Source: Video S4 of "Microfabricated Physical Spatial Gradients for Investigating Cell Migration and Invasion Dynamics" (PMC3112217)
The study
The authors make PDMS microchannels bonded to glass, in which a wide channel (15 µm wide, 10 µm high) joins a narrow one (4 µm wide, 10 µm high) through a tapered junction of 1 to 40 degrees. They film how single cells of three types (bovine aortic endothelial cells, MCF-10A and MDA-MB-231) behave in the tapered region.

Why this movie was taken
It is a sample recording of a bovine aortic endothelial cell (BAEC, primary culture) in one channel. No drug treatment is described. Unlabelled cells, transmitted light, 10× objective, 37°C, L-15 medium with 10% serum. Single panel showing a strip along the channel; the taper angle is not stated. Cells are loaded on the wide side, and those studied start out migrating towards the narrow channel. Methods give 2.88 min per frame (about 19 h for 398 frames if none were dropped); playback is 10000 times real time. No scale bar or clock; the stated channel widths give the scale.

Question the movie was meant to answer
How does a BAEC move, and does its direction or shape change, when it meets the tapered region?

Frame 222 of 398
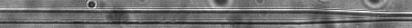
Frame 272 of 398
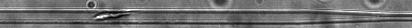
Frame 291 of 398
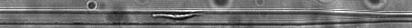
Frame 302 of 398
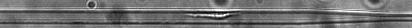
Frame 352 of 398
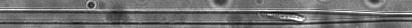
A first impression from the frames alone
The same overstretched shape occurs twice with opposite outcomes: tail recoil in the straight channel, front collapse in the taper. Seen: at frame 261 and again at frame 329 the cell has a very thin tail ending in a knob, a small compact body, a short spur from the body toward the opposite wall, and a length of about 75 to 80 µm. After 261 the tail pulls in and the cell goes on. After 329 the front is lost, and by 341 the cell is compact before it reverses. Inference: a maximally stretched cell may be a tug-of-war in which the weaker end yields. Narrowing could bias the result by shrinking the front's adhesive area, with no dedicated confinement sensor. Frame 261 acts as a partial internal control: high stretch with a spur toward the opposite wall did not by itself cause reversal.

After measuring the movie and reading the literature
Stretched endothelial cell loses its front in taper
In one filmed endothelial cell, three stretches in a straight channel ended with the tail pulling in, and the single stretch in a narrowing channel ended with the front letting go and the cell turning around; what decides which end gives way was not tested.

What decides which end of the cell gives way was not tested: that needs force or adhesion imaging, tail cutting, or many endothelial tracks, none available here. The behaviour itself can be described, in one cell.

The endothelial cell in Video S4 crawls along one wall of the wide channel, enters a gradual taper and turns back. The first reader saw the same overstretched shape at frames 261 and 329, followed by tail recoil in one case and front collapse in the other. I tracked both ends.

The shapes and outcomes are broadly there: a thin knobbed tail and a compact body, 73-77 and 81-85 um long (absolute scale may be low by up to a third). But they are not the same state. At 261 the cell is past its peak, its tail overtaking the front. At 329 it is still lengthening, and the front leads for eight more frames. The side features differ too: fine processes at 261, a body bulge at 329.

Nor are there only two episodes. Three stretch cycles precede the taper, 3 of 3 relieved at the tail, one of them shallow; the clearest is a 36 um tail jump between frames 304 and 305. The single cycle in the taper ends at the front, which falls back about 42 um in four frames after 337. The tail keeps coming in at about 2 px per frame throughout, and the old rear leads from about 342-344.

This fits ordinary stick-slip crawling in which the front fails on the last cycle. The steady tail speaks against a literal tug-of-war, and loss of front polarity followed by retraction would look the same. Length does not decide it: the straight-channel and taper peaks agree to within about 5%, and their order depends on threshold, so a critical length is not excluded.

Other movies help little. The permeating endothelial cell in S3 releases its tail at the entrance of a steeper taper and goes through: one unmatched cell. The reversing MCF-10A cell in S6 turns smoothly without a thin tail, so that shape is not needed for reversal there. None of the five shows the front collapse.

The paper reports the reversal and its frequency but tracks only centres of mass. Figs 1, 3 and 5 were viewed; Figs 2 and 4 were not opened, and no calls remain. Competition between front and rear protrusions is already reviewed as a cause of reversal on 1D lanes, contact-area feedback has been modelled, and front loss followed by protrusion at the other end is documented at lane ends. What is left as new is the setting: one endothelial cell in a closed taper.

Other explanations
(a) Confinement- or signal-driven loss of front polarity, with retraction as consequence. For: the front fails at about half to 60% of channel width, the tail does not stall, the front thins before it retracts. Against: no marker, so nothing direct. About 0.35, not separable from tug-of-war.
(b) Reversal unrelated to the taper. For: cells on 1D lanes reverse spontaneously; the paper allows for random repolarization; the S3 kymograph shows the rear edge moving back late in the narrow straight part, about frames 480-500 (not scored). Against: the only reversal in this track falls in the taper. The paper's BAEC reversal rate is 88% for low gradient (below 3 degrees) and, from 60% permeation, about 40% for high; which applies depends on whether its angle is per wall or included. About 0.25.
(c) Frame 261 as an internal control: weak. It is already retracting. The earlier peak (253-256) is a closer length match, to within about 5%, but it is one event and the order depends on threshold.
(d) Artefact (drift, duplicated frames): rejected for the end positions. Illumination flicker and dark taper background blur the faint front; the true lamella tip may lie ahead of the tracked edge.

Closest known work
Nearest: PMC11062138 (opened, passages), review of mesenchymal migration on 1D lanes. Same: front and back positions, length oscillations, stick-slip clutch, protrusion competition by membrane tension as reversal mechanism, long-lasting rear protrusions raising reversal probability, pass-or-reverse at an adhesion step. Differs: flat lanes and ligand steps, other cells. Left as new: only the setting, one endothelial cell in a closed taper.
PMC5436877 (opened, passages): model of two competing lamellipodia whose contact area feeds back on Rac/Rho, close to the "shrinking adhesive area" idea. Differs: melanoma on post arrays, no taper.
PMC7153896 (opened, passages): MDA-MB-231 at microlane ends lose the lamellipodium, shorten, then protrude from the opposite end; same order as frames 337-344. Differs: adhesion boundary on a flat pattern; tip shape had no significant effect on reversal time.
PMC3112217 (source, opened): reversal in a taper, no end dynamics.
PMC6863396 (title and abstract only): membrane tension and rear retraction.
Hennig 2020, Amiri 2023 and Sens 2020 are known here only as cited in the review.

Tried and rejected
Frame duplication and drift: none found. 261 and 329 as matched states: rejected by length and end speeds. Tail stalled in the taper: rejected, about 2 px/frame through front collapse. My earlier statement that the straight and taper peaks are equal in length: narrowed, since it rests on one frame (256) and the order changes with threshold. My earlier use of S3 as a comparison in the taper: narrowed, since its tail releases at the taper entrance and its taper is steeper. Automatic end tracking after frame 370 is noisy and unused. S3 front is too dark for a reliable length. S1 and S2 not scored: low resolution, other cell types. Searches found no paper scoring which end retracts in a taper; limited to open-access titles and abstracts.

